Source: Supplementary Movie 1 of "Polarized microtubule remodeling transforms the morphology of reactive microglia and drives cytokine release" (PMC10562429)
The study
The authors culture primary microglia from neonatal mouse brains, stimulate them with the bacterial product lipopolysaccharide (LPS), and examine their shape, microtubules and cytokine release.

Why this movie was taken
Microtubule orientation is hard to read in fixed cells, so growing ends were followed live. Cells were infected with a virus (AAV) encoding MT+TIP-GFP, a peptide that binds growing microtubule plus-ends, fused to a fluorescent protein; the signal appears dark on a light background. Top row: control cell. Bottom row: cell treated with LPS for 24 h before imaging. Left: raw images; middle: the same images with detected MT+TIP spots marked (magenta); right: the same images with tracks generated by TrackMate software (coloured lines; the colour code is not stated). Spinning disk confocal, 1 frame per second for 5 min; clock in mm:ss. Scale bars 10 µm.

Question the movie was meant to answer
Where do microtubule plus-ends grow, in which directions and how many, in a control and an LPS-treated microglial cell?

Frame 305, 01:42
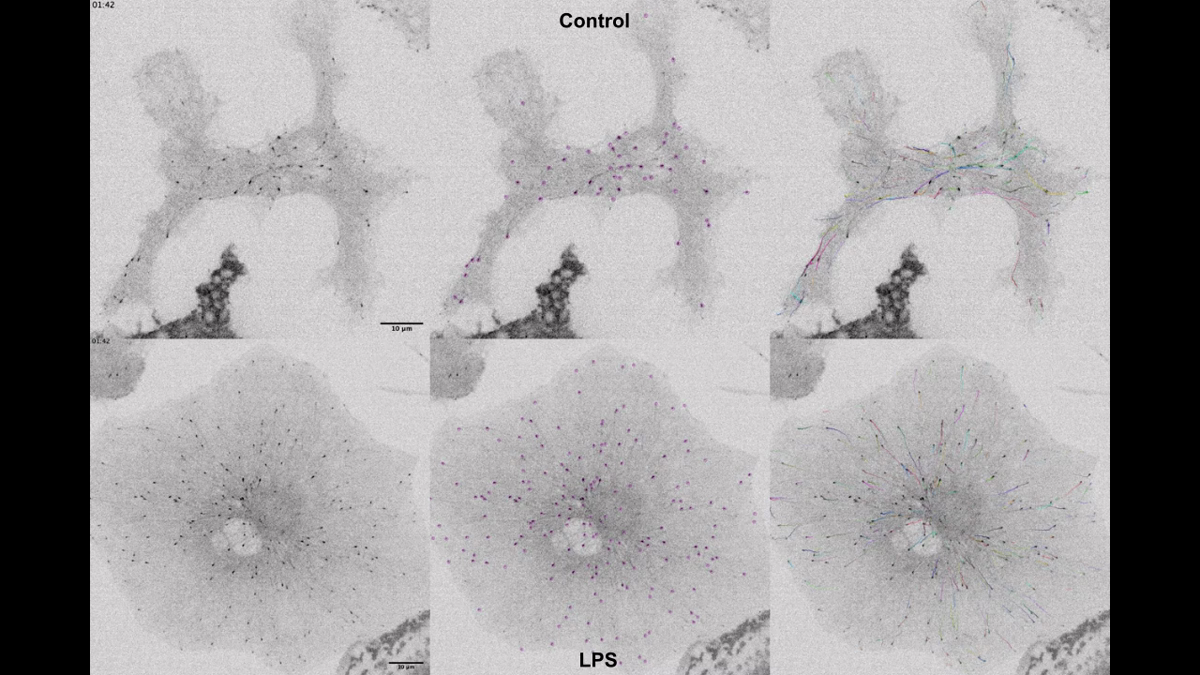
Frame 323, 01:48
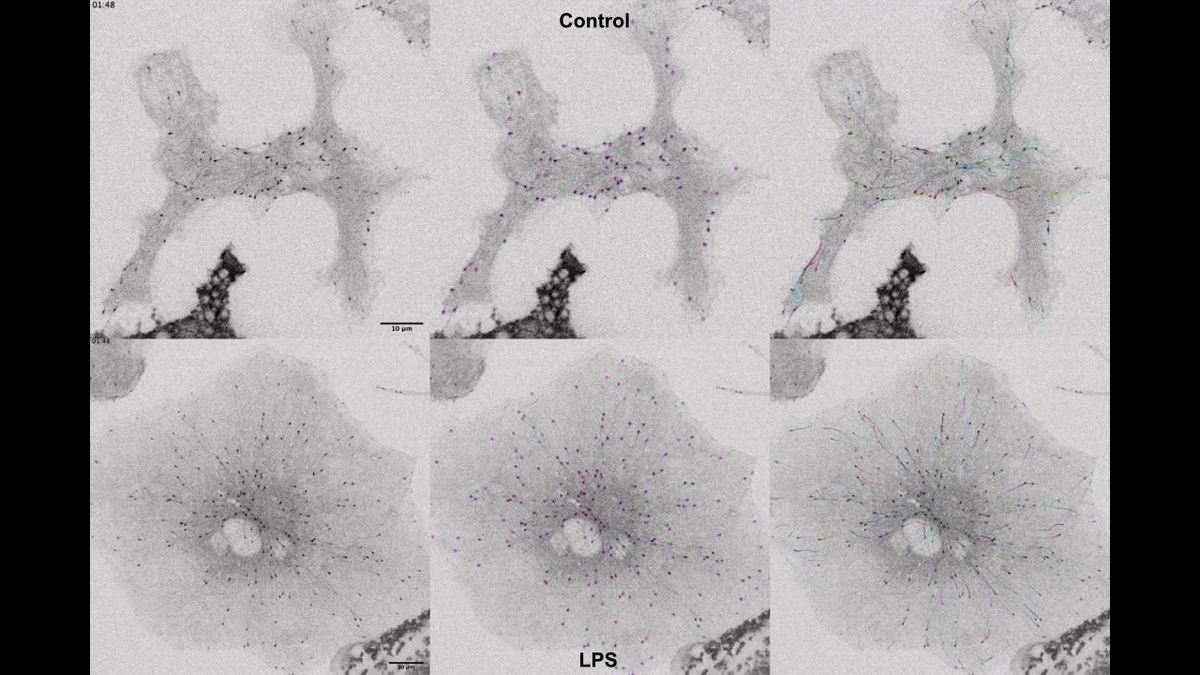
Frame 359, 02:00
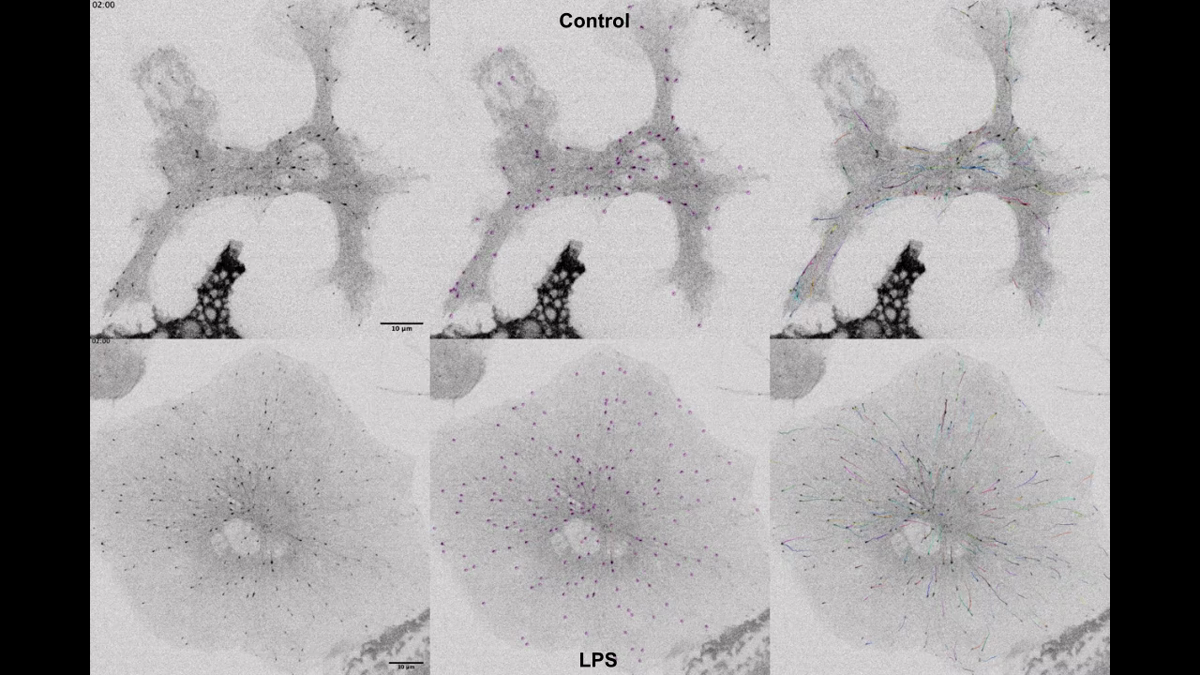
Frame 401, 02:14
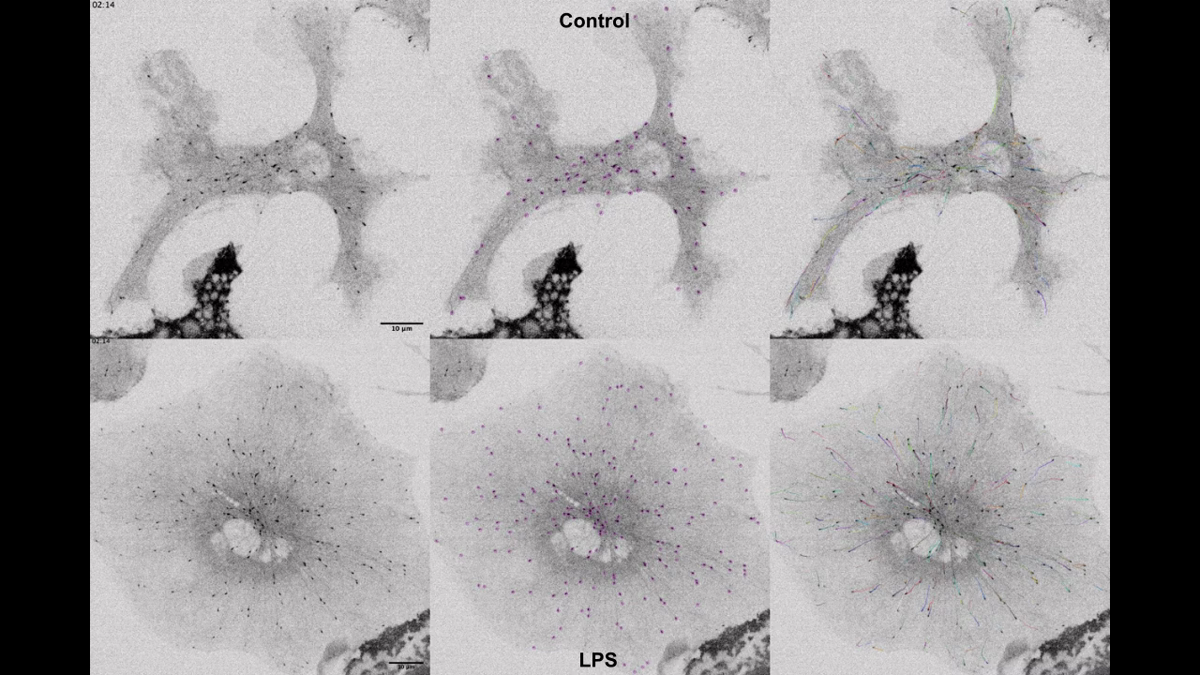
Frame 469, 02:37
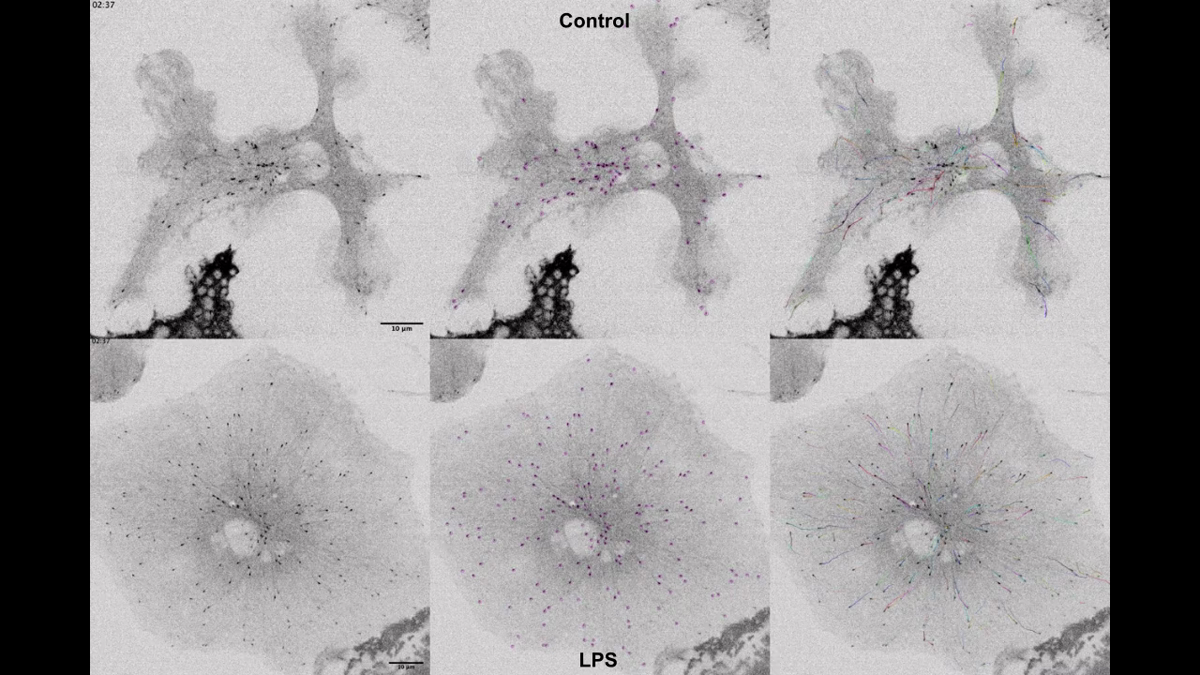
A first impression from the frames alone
The branched control cell has one persistent perinuclear growth origin rather than a visibly scattered array. Frames: through much of the movie plus-ends part beside the pale oval, some toward the oblique process and others past it toward the upper, lateral and broad processes. Compact comet stars form there around 02:46 and 03:12. Established knowledge, from the review cited in the summary: resting microglia are described as having Golgi-nucleated, mixed-polarity arrays. Inference: an active perinuclear organizer may already exist in this control cell, so the difference after LPS could lie more in cell shape or in suppression of other sites than in creating a focus. One cultured neonatal cell may also not be fully resting.

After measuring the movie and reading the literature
Untreated microglia already has one microtubule hub
In the one untreated, branched microglial cell of this movie most microtubules grow outward from a single spot beside the pale oval (probably the nucleus), less strictly than in the one LPS-treated cell, and the source paper already marks that spot as the organizing centre.

What could not be tested comes first: the movie has one control cell, one LPS cell and no centrosome or Golgi marker. Which organelle lies at the focus, and how LPS changes the array, are outside its reach.

Within that limit the first reader was right. In the one branched control cell, growing microtubule ends spread outward from one place just left of the pale oval. After removing duplicate frames, I tracked the comets and asked which point best explains their directions. From the best point, 90% of 1,125 tracks lead away, measured along the cell's shape. Close to it they leave in 6-8 of 8 sectors. The pattern far exceeds what random reversals of the same tracks give (0.699 against at most 0.295), and a centre found in one half of the movie still works in the other, at 84-87% outward. New tracks begin there two to three times more often than the number of comets predicts.

Several measurements limit the claim. About 10-14% of tracks run inward, against 2-4% in the LPS cell. A centre more than 8 µm away still scores 85% for the whole cell, because processes guide growth. The focus drifts about 4 µm. Most track starts lie elsewhere and cannot be separated from rescue or refocusing, so 'one origin' is proved only as one dominant divergence centre. The stars at 02:46 and 03:12 are ordinary fluctuations.

After nocodazole washout (Movie 2), one of two control cells has a strong steady focus and the other none that is stable; both LPS cells have one, fading in the last third of LPS 1. The feature is thus not shown to be general.

The paper already contains the point. Fig. 4d shows this very cell with its organizing centre marked, about 1.4 µm from my estimate, and the Methods place the centrosome at the origin of most tracks. The text says control cells nucleate at centrosomal and peripheral sites, with LPS leaving only the first. Fig. 4e gives about 22% inward growth on average in controls, so this cell lies toward the orderly end. Supplementary Fig. 3 argues against the virus itself causing inflammation.

The interpretation is partly supported. An active organizer already present is seen; its identity as centrosome is inferred, with a direct precedent in zebrafish microglia. Shape against suppression of other sites stays open. The finding is real, expected and in print; what is left is a number for one example cell.

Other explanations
1. Scattered nucleation, the focus only reflecting more cytoplasm or more comets: about 0.05 as a full account. Starts per detection are two to three times higher at the focus and the divergence exceeds the sign-flip null. Scattered sites in addition to the focus are not excluded.
2. Narrow processes create an apparent centre: about 0.05 for the centre itself. For: a centre more than 8 µm away still scores 0.85. Against: 6-8 of 8 sectors filled within 8 µm.
3. Compact Golgi beside the centrosome: about 0.2, not testable here. For: about 40% of free microtubules after washout in control cells come from Golgi.
4. The cell is partly reactive from culture: about 0.3, compatible with the best explanation. Against: virus alone does not raise Il1b, Nos2 or Ptgs2 (Supplementary Fig. 3a). For: morphology is heterogeneous in both conditions. That bulk assay does not describe this cell.
5. The treatment difference is only shape: cannot tell from one cell each.

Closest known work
PMC10562429 (source, opened): nearest. Same cell, MTOC marked, centrosomal nucleation in controls stated; emphasis differs (disorganized against radial). What is left as new is only the all-track number for this cell (about 90% outward).
PMC9674339 (opened in passages): zebrafish microglia in vivo; the EB3 comet cluster colocalizes with the centrosome reporter. Same kind of focus, with the marker this movie lacks; other species and context.
PMC13137944 (review, opened in passages): homeostatic microglia described as mainly Golgi-outpost, mixed polarity, with a 'minor centrosomal contribution'; this cell departs in degree. Rosito et al. 2023, cited there, was not found by search and not read.
PMC9744438 (commentary on PMC9674339; search opening only).

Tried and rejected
Centre fitted and scored on the same tracks: checked with held-out time and sign flips, holds, weaker in one direction (0.51). Broken tracks as false origins: removed, excess at the focus remains. Spot density: divided out. Straight-line distance misclassifying tracks in curved processes: 14.4% against 13.7% inward, no real effect. Stars as special events: similar peak near image 111. Movie 2 tracking failed in three of four cells and was replaced by a spot-activity map, then repeated inside the cells because control 2's first peak lay on its edge. A local-fit script stopped on the last 30-s window; that window was later scored with held-out data. One run gave no output and was rerun coarser.

